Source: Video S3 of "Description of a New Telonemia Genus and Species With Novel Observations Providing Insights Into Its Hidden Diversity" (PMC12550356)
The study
The authors isolate telonemids, a little-studied group of single-celled, phagotrophic eukaryotes with two flagella, from seawater. They compare the isolates by 18S rRNA sequence, cell measurements, light and scanning electron microscopy, and live behaviour.

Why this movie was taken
It is part of the description of the external morphology and behaviour of one isolate, Telonema subtile strain BEAP0314, from Antarctic surface water. The culture was kept at 4°C in darkness and also contains bacteria and other eukaryotes serving as prey; nothing in the frames is labelled. Telonemids are typically pear-shaped, with both flagella emerging near a short rostrum at one end, which this paper calls antapical. Imaging is differential interference contrast (DIC) on an inverted microscope with a 63× oil lens: no stain or fluorescent marker, and grey levels are optical relief. Single panel, about 60 frames covering 90 s (about 1.5 s per frame, worked out from these figures), played 10× faster than real time. No clock is printed. Scale bar 20 µm.

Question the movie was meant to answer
What do living cells of this isolate look like, and how do their bodies and any extensions behave over time?

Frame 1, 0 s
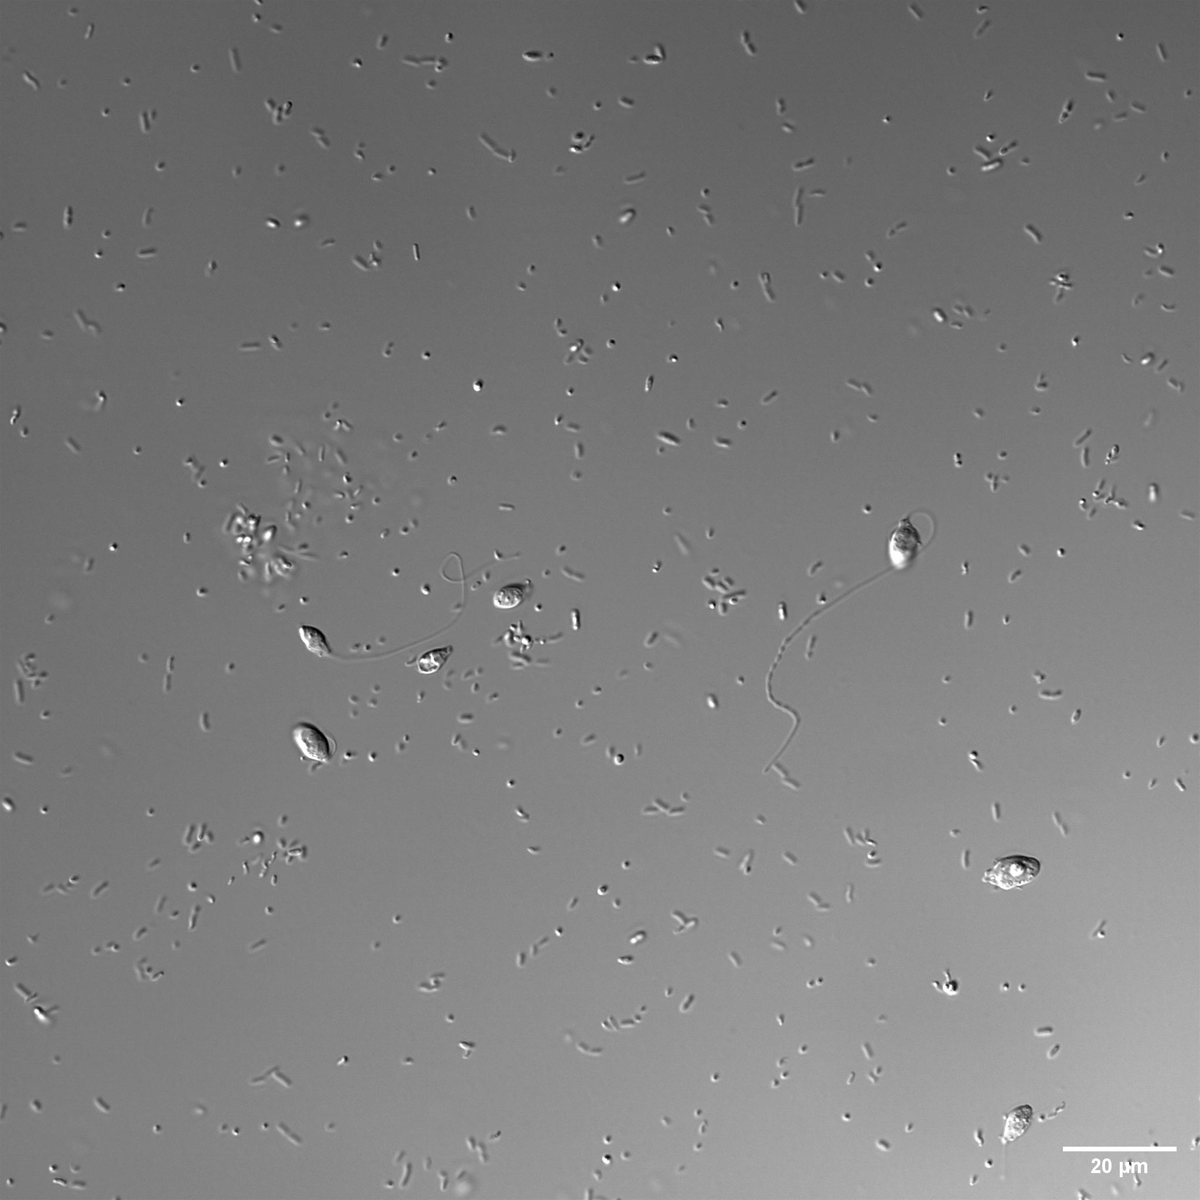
This is a mixed culture in which telonemids, single-celled predators, live among bacteria and other eukaryotes. Telonemids normally swim with two flagella that emerge beside a short rostrum at the antapical end, and they engulf prey by phagocytosis. The movie asks how living cells of this cold-water isolate hold or reshape their bodies and extensions over 90 s.

The clearest cell is pear-shaped, about 9 µm by 5.5 µm, with a narrow, rostrum-like tip. Its granular contents lie toward that tip, and probably include food vacuoles, though DIC relief alone cannot identify them. A fine filament, probably a flagellum, arcs from the tip and back along the cell's flank. A much longer thread, roughly 45–50 µm, leaves near the broad end and becomes kinked and faintly beaded farther out. The arc points toward the thread's base, so the two could be one filament passing beneath the cell. Otherwise, the thread may be a separate, pseudopodium-like extension, its length being several times the body. A second, slimmer cell carries a comparable thread that leaves its narrow end, crosses itself in a loop and runs on as a fainter stretch, so the feature is not unique to one individual. A third, smaller pear-shaped cell, probably also a telonemid, has a short straight thread of only about 6 µm at its narrow end, within the reach of an ordinary flagellum.

Several other cells show no long thread, and some may be prey eukaryotes. Rod-shaped and round bacteria lie all around, so potential food is plentiful, but no capture is visible. One frame cannot show whether the threads beat, extend, retract or stick to the glass.

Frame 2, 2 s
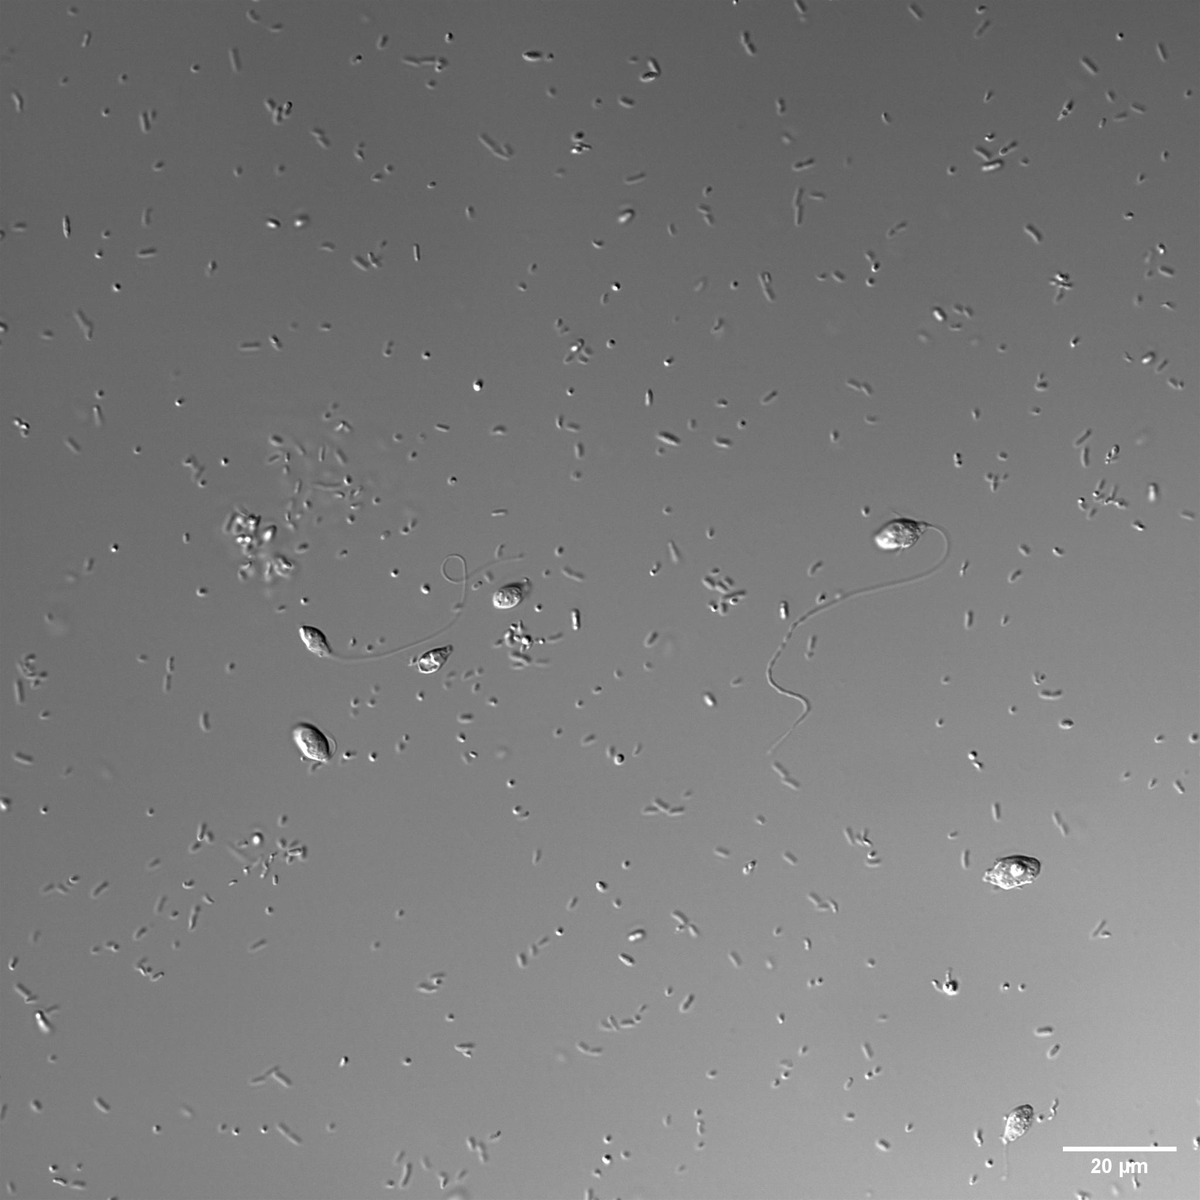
The telonemid has swung by roughly 60–65° on a flexible tether: its rostrum has turned sideways, while the body has moved only about 2 µm. This corrects my reading of an origin near the broad end: the arc and thread are one filament, running unbroken from the narrow, rostrum-bearing tip and around the cell. Its full length is about 65 µm, close to the earlier arc and thread combined, so turning has revealed its course without clear growth or retraction.

The outer thread slides about 3 µm past nearly stationary bacteria yet keeps its kinks, suggesting pliability with drag or loose adhesion, not a firmly fixed end. Fine, short filaments now flank the body. They may be flagella supplying the turning force, making the thread probably a separate pseudopodium-like extension, though a single interval cannot prove this.

The second cell's body and the base of its thread stay put; only the loop and the fainter stretch beyond it shift slightly.

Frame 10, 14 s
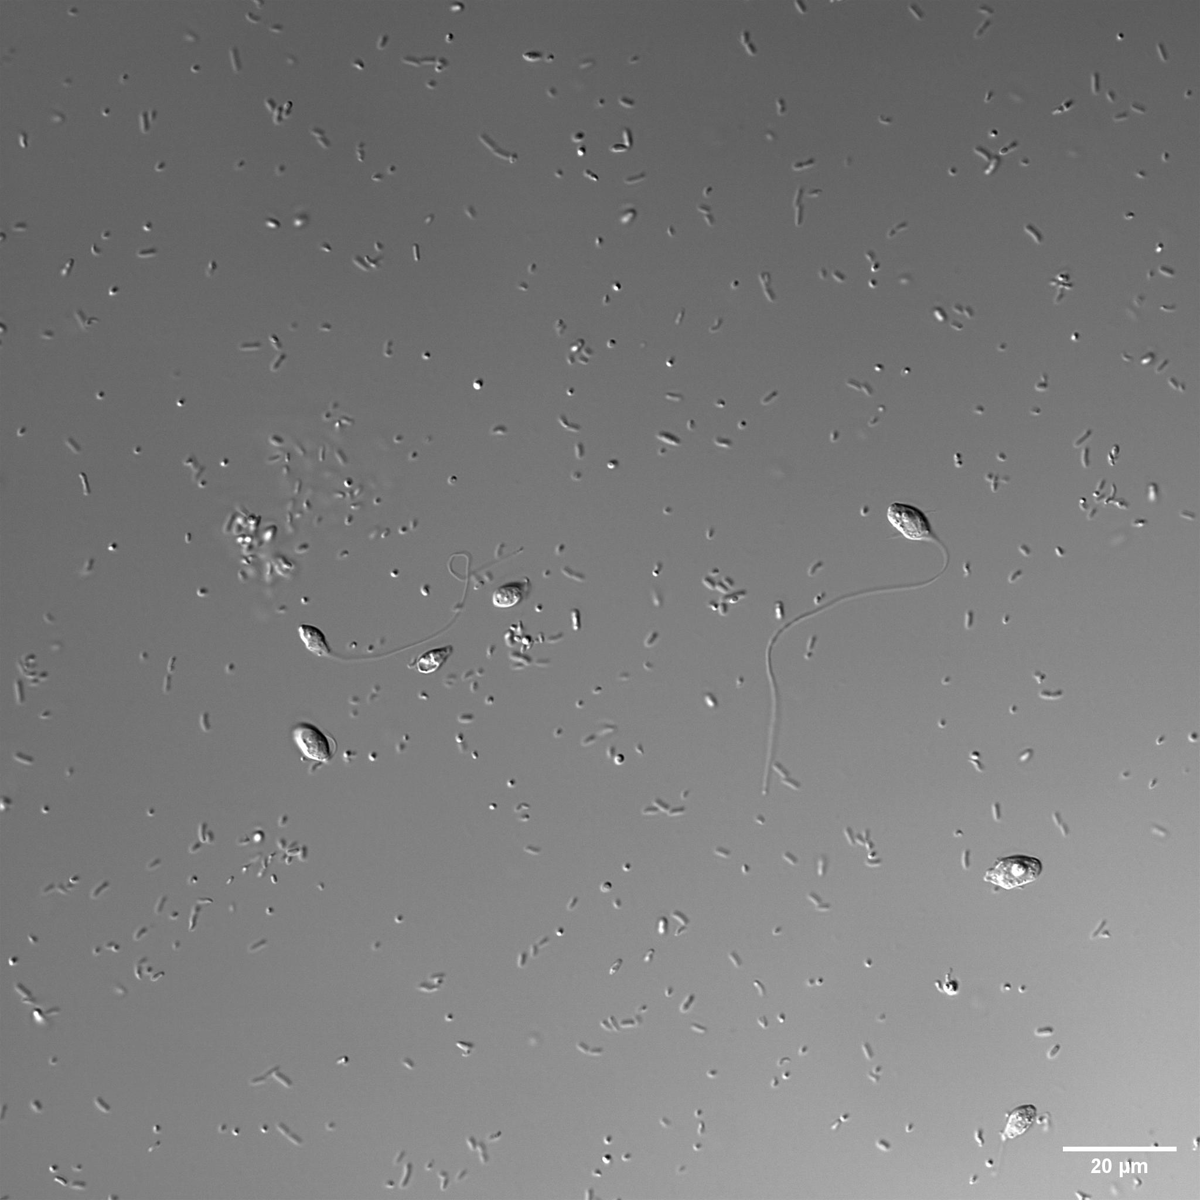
The telonemid is straightening its long extension: the outer kinks kept at 2 s unfold steadily into a nearly straight run, carrying the free end about 7 µm outward. Because the traced length stays near 65–70 µm, the extension is mostly redistributing its curvature, not visibly growing. Neighbouring bacteria hold position, so bulk flow is an unlikely cause. Elastic recoil of an internal cytoskeleton, perhaps microtubules, or active bending by the cell could drive it.

This slow, one-way change shows no travelling wave, unlike ordinary flagellar beating. The body now tapers smoothly into the extension, which is thicker than the fine filaments projecting from each flank. In another isolate of this species the flagella measured 7.5–9.2 µm, about a body length, and in its freshwater relative T. papanine motionless cells attach by a thin pseudopodium of up to 10.7 µm (PMC8924772). The extension here is some seven times longer than those flagella. Together these features strengthen the pseudopodium interpretation, with the filaments probably the flagella.

The body turns a further 50–55°, mostly in the first several seconds, then changes heading only slowly while the outer extension keeps straightening. The two movements are therefore at least partly independent. The second cell keeps its looped thread, and no prey capture is visible.

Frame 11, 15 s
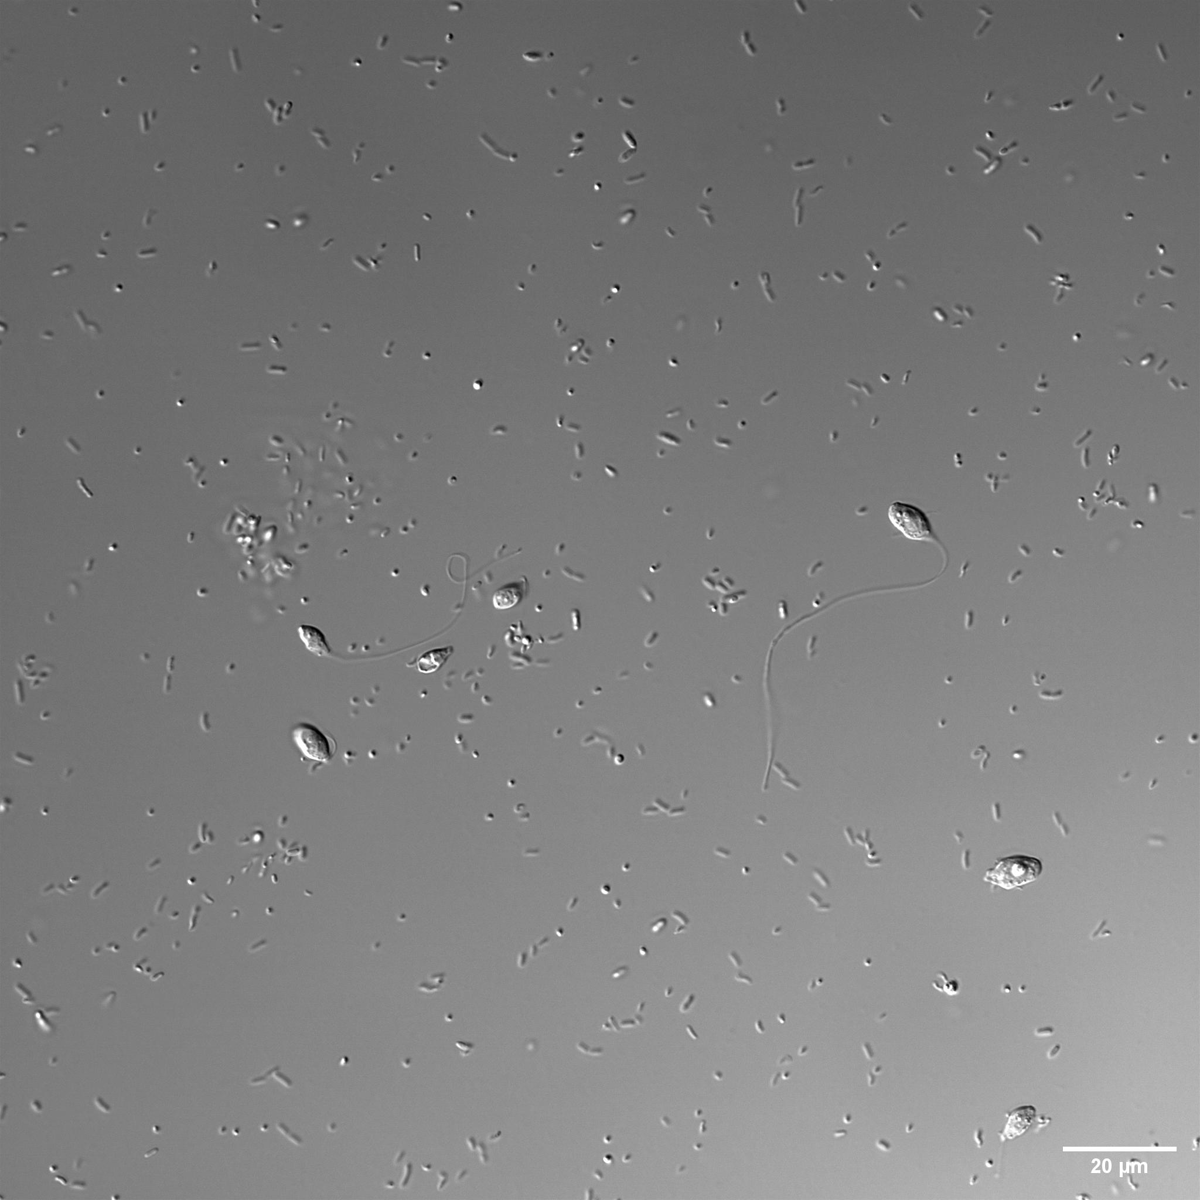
The telonemid has stopped pushing out its free end and is now shifting a shallow bend along the outer part of its extension. The gentle S-curve beyond the main elbow sits roughly 5-8 µm nearer the tip, with sideways displacement of only about 1 µm. The tip has drawn back by barely half a micron, so this is again a change of shape without clear growth or retraction.

This qualifies my 14 s statement that the change was one-way with no travelling wave: a slow, low-amplitude bend may be moving outward, though one interval cannot distinguish active propagation from curvature relaxing along an elastic thread. The thick base merging with the body still favours a pseudopodium.

The body and the proximal curve are nearly unchanged, so the shape change is largely confined to the outer extension. Nearby bacteria reorient individually, consistent with Brownian motion or their own swimming, not with a common flow.

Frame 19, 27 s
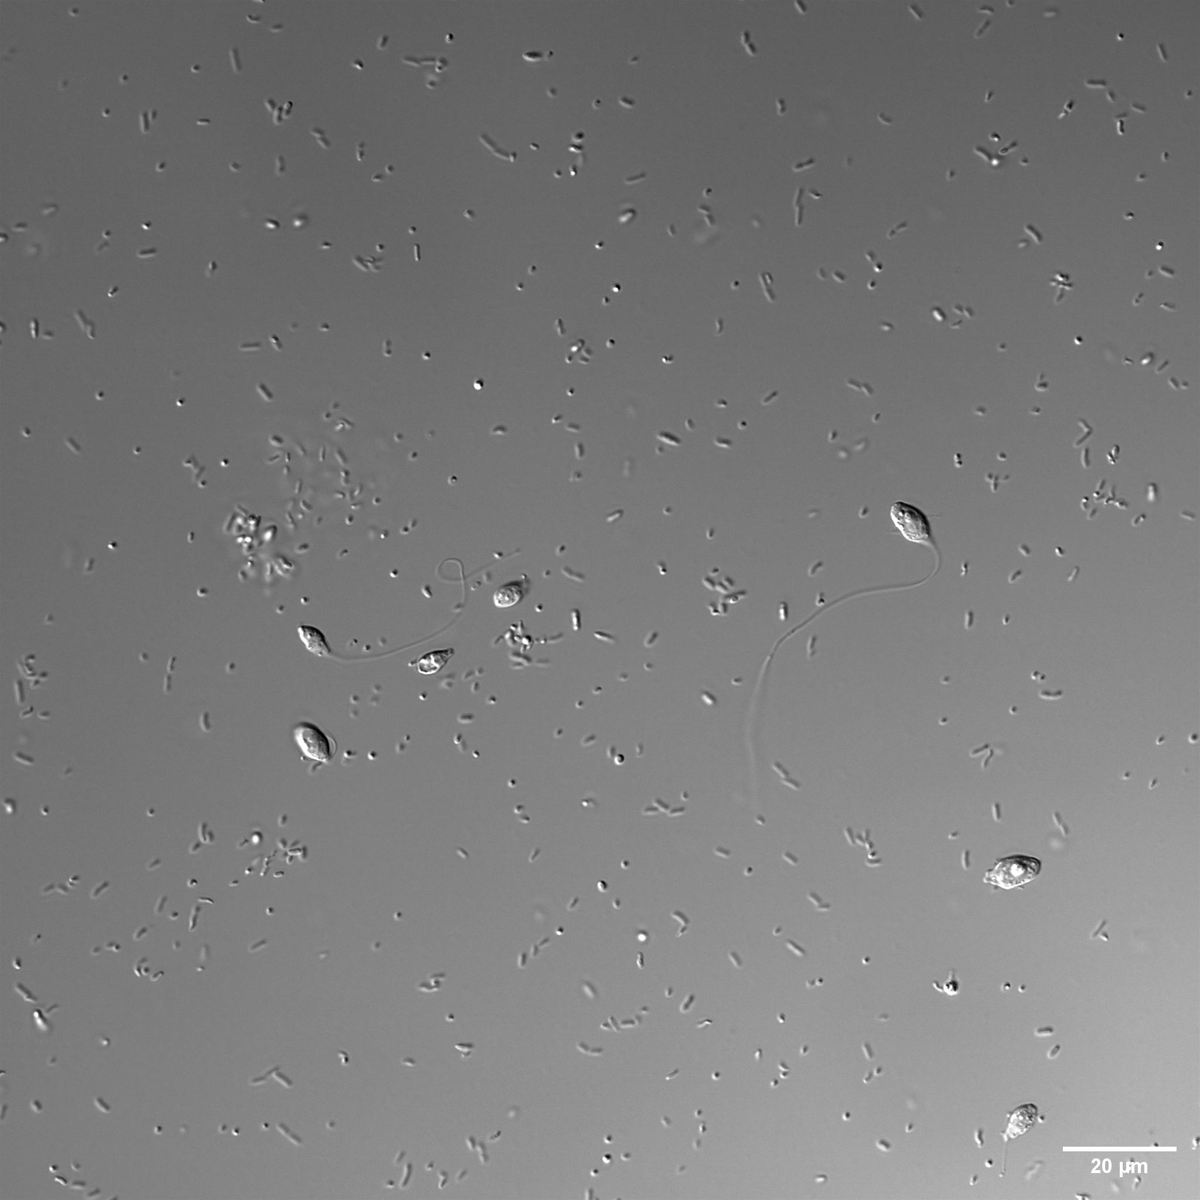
The telonemid folds its extension abruptly and then opens it slowly. Between 15 and 17 s the nearly straight outer part collapses into a deep S, pulling the free end about 8–9 µm closer in a single 1.5 s interval. By 18 s the fold has already begun to open, with the outermost part swung out to one side. It passes through an oblique limb at 20 s and reaches a broad, shallow arc by 27 s. The traced length comes out shortest, about 60 µm, just when the fold is out of focus, and near 65 µm either side of it, so this is folding, some of it in depth, without clear growth or retraction. The outermost part stays blurred until the end of the interval, so it is unlikely to be stuck along the glass.

Such a sudden fold in an extension that had been straightening contradicts my earlier idea of a single elastic recoil. Many neighbouring bacteria hold their places, which argues against a common flow and favours active bending. The fold is a single irregular event, unlike the repeating wave of an ordinary flagellar beat.

The body turns only about 10°, and the curve beside its tapered base shifts about 1.5 µm, so the fold starts well away from the cell. The fine flank filaments persist, but their origins are not visible, so they could also be thin pseudopodia. The second cell keeps its loop, and no prey is captured.

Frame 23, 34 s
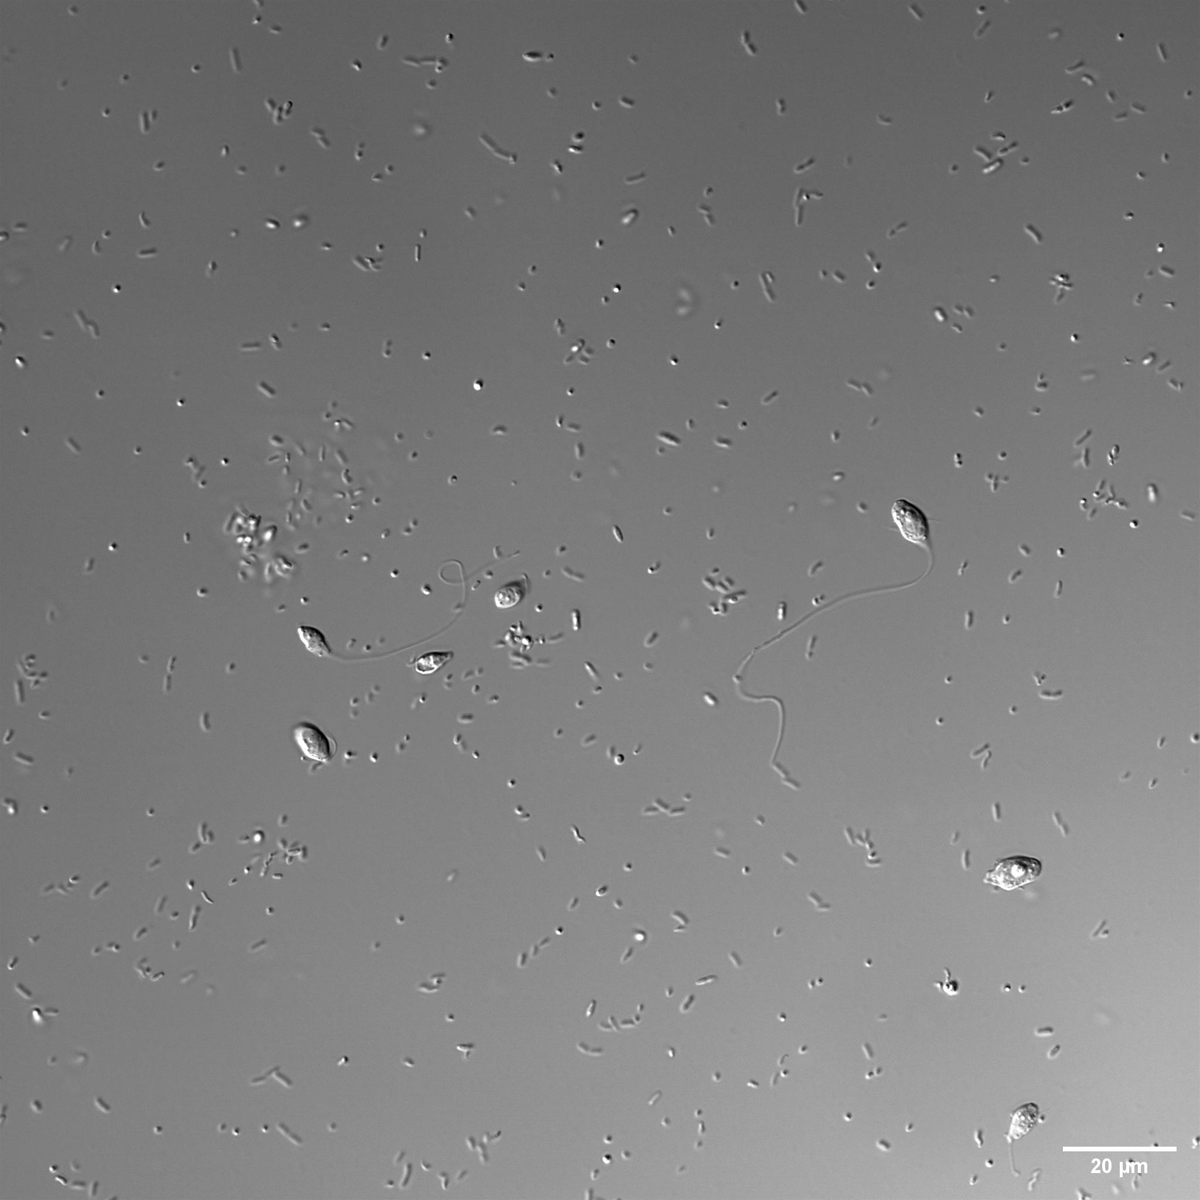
The telonemid is now bending its extension sharply for a second time, and the force again appears to act locally in the outer part. The broad arc straightens by 29–31 s. An S-bend then forms within about 3 s, leaving a tight turn roughly 40 µm from the body and drawing the free end back about 8 µm, much as in the fold at 17 s. Traced length stays near 65–70 µm, so the extension is folding, not visibly retracting.

The proximal half moves only a micron or so, and nearby bacteria show no shared drift. This favours active bending, perhaps by internal cytoskeletal sliding or contraction, although compression along a flexible thread could also buckle it. The outer part is again in focus, and its end overlaps a bacterium that was already there; contact is uncertain and no capture is visible.

The body turns about 10°, and the straight flank filaments swing with it, suggesting they are attached. No beat is resolved at this frame interval, leaving their role in turning unproven.

